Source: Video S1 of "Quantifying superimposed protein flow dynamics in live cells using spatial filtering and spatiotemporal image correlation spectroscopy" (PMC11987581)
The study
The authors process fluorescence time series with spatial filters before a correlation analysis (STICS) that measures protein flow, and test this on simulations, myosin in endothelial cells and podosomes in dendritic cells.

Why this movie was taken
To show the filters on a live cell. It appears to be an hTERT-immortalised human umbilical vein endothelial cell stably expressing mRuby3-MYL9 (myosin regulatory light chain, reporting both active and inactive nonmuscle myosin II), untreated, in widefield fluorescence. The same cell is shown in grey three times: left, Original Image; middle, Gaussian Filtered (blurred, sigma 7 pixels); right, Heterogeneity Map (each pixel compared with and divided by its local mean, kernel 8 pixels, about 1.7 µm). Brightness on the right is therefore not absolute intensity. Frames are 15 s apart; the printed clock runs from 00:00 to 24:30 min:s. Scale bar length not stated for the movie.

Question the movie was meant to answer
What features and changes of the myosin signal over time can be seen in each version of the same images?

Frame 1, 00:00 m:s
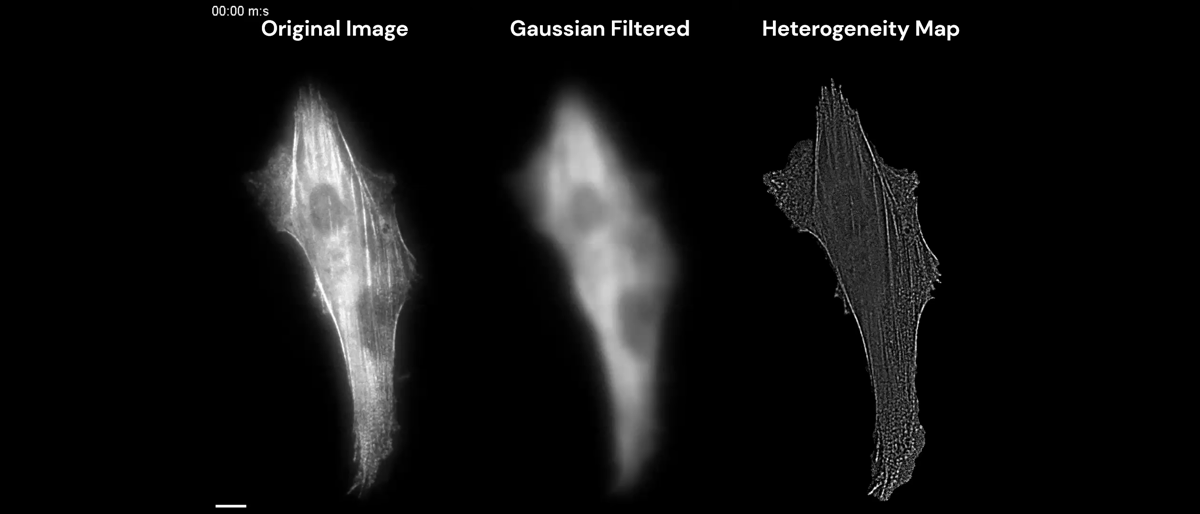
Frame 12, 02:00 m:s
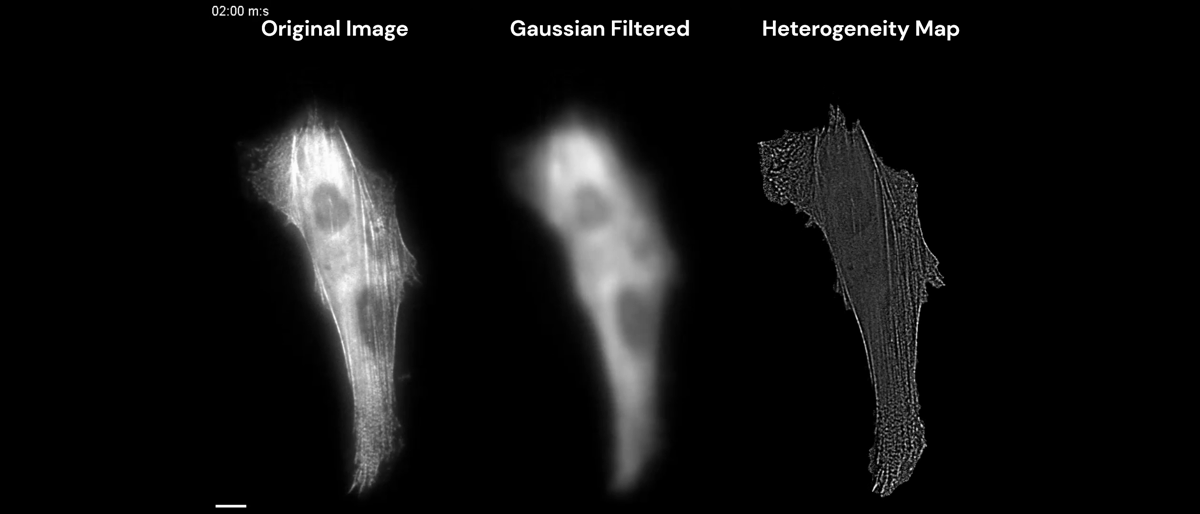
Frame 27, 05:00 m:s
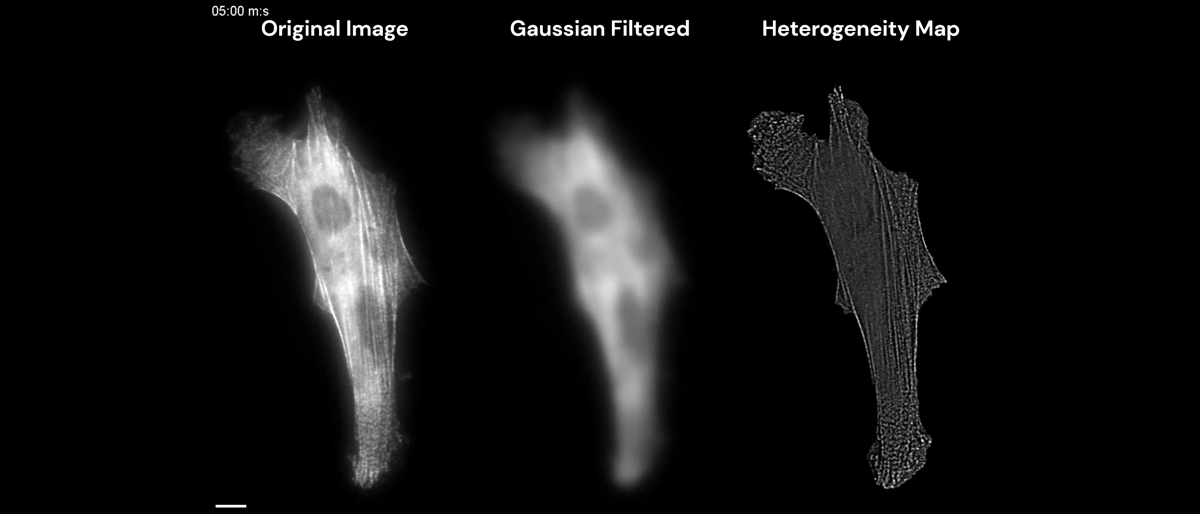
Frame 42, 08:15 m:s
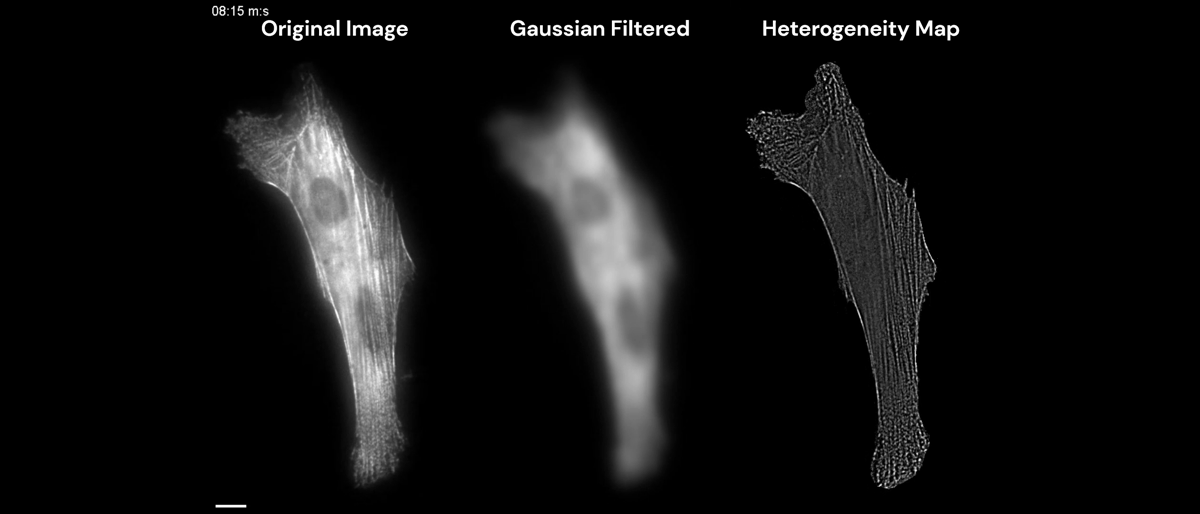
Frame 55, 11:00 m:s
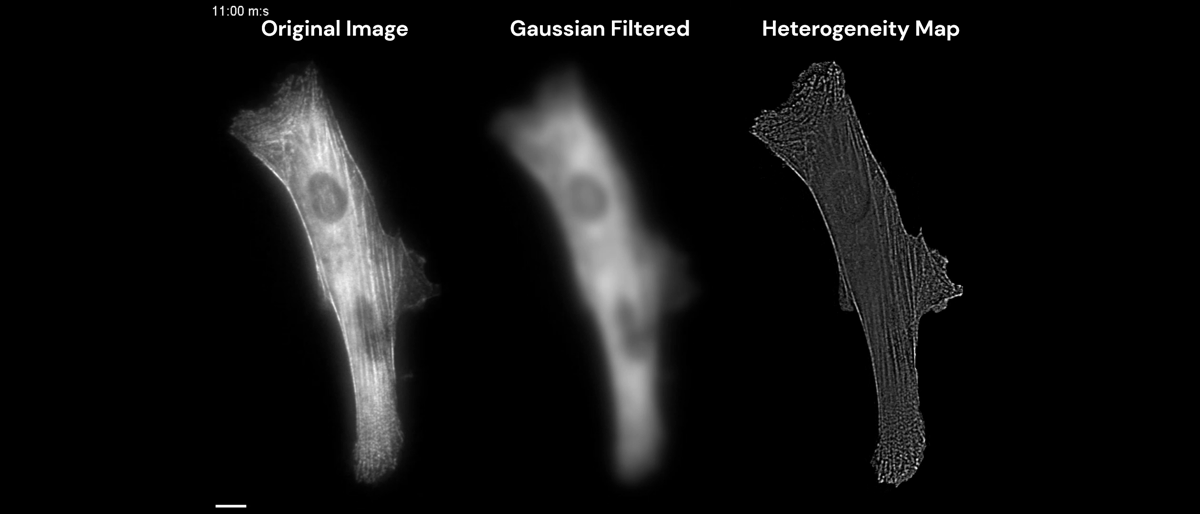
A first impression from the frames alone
Protrusions recur at the same flank sites, and an older lobe creeps toward the narrow end before a new one appears where it began. Seen: on the flank that later carries the large lamella, a small lobe spreads and fails at about 02:30-05:00. A lobe then grows at nearly the same level from 12:00. Its centre shifts gradually toward the narrow end between about 17:15 and 24:30, and by 23:30 a fresh lobe appears near the original level. The opposite flank also protrudes repeatedly at about one level: the early point, the lamella from 08:45 and the regrown fan from 21:45. Positions were judged by eye. Established: Rac/actin networks can be excitable, with refractory periods and travelling protrusion waves. Inference: the cell may keep fixed protrusion hot spots, set by adhesions, microtubules or signalling memory, and launch lobes that travel sideways. The notes treat these as separate local events.

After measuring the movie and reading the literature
Some protrusion sites restart; one lobe widens sideways
In one myosin-labelled vessel-lining cell, 6 of 11 new flank protrusions began at two edge corners (three at each), and one of those six then widened towards the cell's narrow tip while its starting end stayed in place.

Limits first. This is one cell, with three onsets at each of two sites. The chance test was chosen after seeing the data, and no adhesion, actin or Rac marker was imaged, so cause is untested.

The first reader saw protrusions returning to the same flank places and an old lobe creeping towards the narrow end. The first half is partly supported; the second needs rewording.

I traced the outline in all 99 distinct images. Left-flank protrusions began at rows 296, 301 and 300, at 1.75, 10.25 and 21.75 minutes; right-flank ones at rows 288, 296 and 268, at 1.5, 8.25 and 21.25 minutes. That is 6 of 11 new onsets; five began elsewhere. The left cluster is tighter than random (p 0.015-0.043), the right is not (p 0.20). The original-image outline misses faint first lobes and spreads the left rows over 12 pixels, which weakens the result. Drift is excluded: debris stays still and the interior moves about 1 pixel lengthwise.

The older left lobe widens instead of moving. Its far border runs from row 306 to about 413 in two bursts with a pause (about 395 in the original image), while its near border stays at the start site; width grows from 7 to 129 pixels. What moves is the protruding zone. This began at 10.25 minutes, not 17:15. It followed one of six corner onsets: the first left lobe failed, the last was cut off by the movie's end, and the right lobes stayed local.

In the quiet period both sites are corners, convex and rough beside smooth arcs, with spikes already present. A corner is not required: the largest new lamella began on a smooth stretch at row 235. That the corners are adhesions is inference. Excitable signalling may contribute, but the intervals are irregular. Left-right pairing failed its cross-correlation test (p 0.29).

A second cell (s001) partly agrees. Two top-edge regions fired twice (4 of 12 events, one pair 37 pixels apart), without a chance test or corner measurement. Ridges run along its edge, and on the lower edge away from the tip.

The source paper analyses internal myosin flow and does not discuss this in the parts read. The nearest opened paper, PMC4320108, reports recurrent local lamellipodia in the same cell type; PMC3914813 reviews bulges travelling along edges and 10-minute cycles. What remains new is a description of two corners and one widening lobe in one cell. I judge it a small example of known behaviour.

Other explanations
1. Excitable Rac/actin wave from a signalling hot spot (first reader). For: travelling active zone with pause and restart; recurrence after 8.5 and 11.5 min (left), 6.75 and 13 min (right). Right-site autocorrelation is positive at 12-14.5 min (up to 0.61), but that overlaps only one pair of events. Against: irregular intervals, no clean period on the left, base stays out instead of a pulse passing. No signalling marker. About 35% that excitability contributes.
2. Chance clustering of few events. For: n=3 per site, post hoc, right p=0.20, left result weakens with the original-image outline. Against: left rows within 5-15 px in all outlines that detect them. About 30%.
3. Substrate features fix the sites. The cell body hardly moved, so cell-fixed and substrate-fixed sites cannot be separated. About 15%.
4. Loosening of the peripheral myosin bundle lets the front advance; bright transverse myosin bands at the lobe front in frames 68 and 90. Not tested; about 20%.
5. Artefact (drift, duplicates, threshold) making the large left lobe: excluded by; <3%.
These overlap and do not sum to 100%.

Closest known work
PMC4320108 (opened, passages), nearest: stationary HUVEC with GFP-actin continually form and withdraw local lamellipodia around the perimeter; blebbistatin nearly abolishes them. Same cell type and structure. Differs: confluent monolayer, event counts and kymographs perpendicular to the edge; no site recurrence or sideways front in the passages read.
PMC3914813 (opened, passages): cites lateral waves round spreading cells, bulges splitting and travelling along the edge, and lamellipodium formation-collapse cycles of about 10 min; models excitability. Same: sideways travel and timescale. Differs: theory and other cells.
PMC7380942 (opened, passages): Rac/Rho waves from front to rear. Differs: whole-cell GTPase activity in polarised migrating cells.
PMC8185649 (abstract opening only): WAVE complex at saddle curvature and expanding lamellipodia.
PMC8942371 (abstract opening only): local Rac1/RhoA protrusion-retraction cycles.
Left as new: only the description, in one cell, of two flank corners firing three times each and one lobe widening one way.

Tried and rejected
Left-right synchrony: cross-correlation p=0.29. Fixed period: not shown; right autocorrelation peak rests on one event pair. Nucleus tracking failed; replaced by debris and interior registration. Lobe translating as a unit: rejected. Fixed travel towards the tip: rejected in s001. Corner required for onset: rejected, 5 of 11 onsets elsewhere.

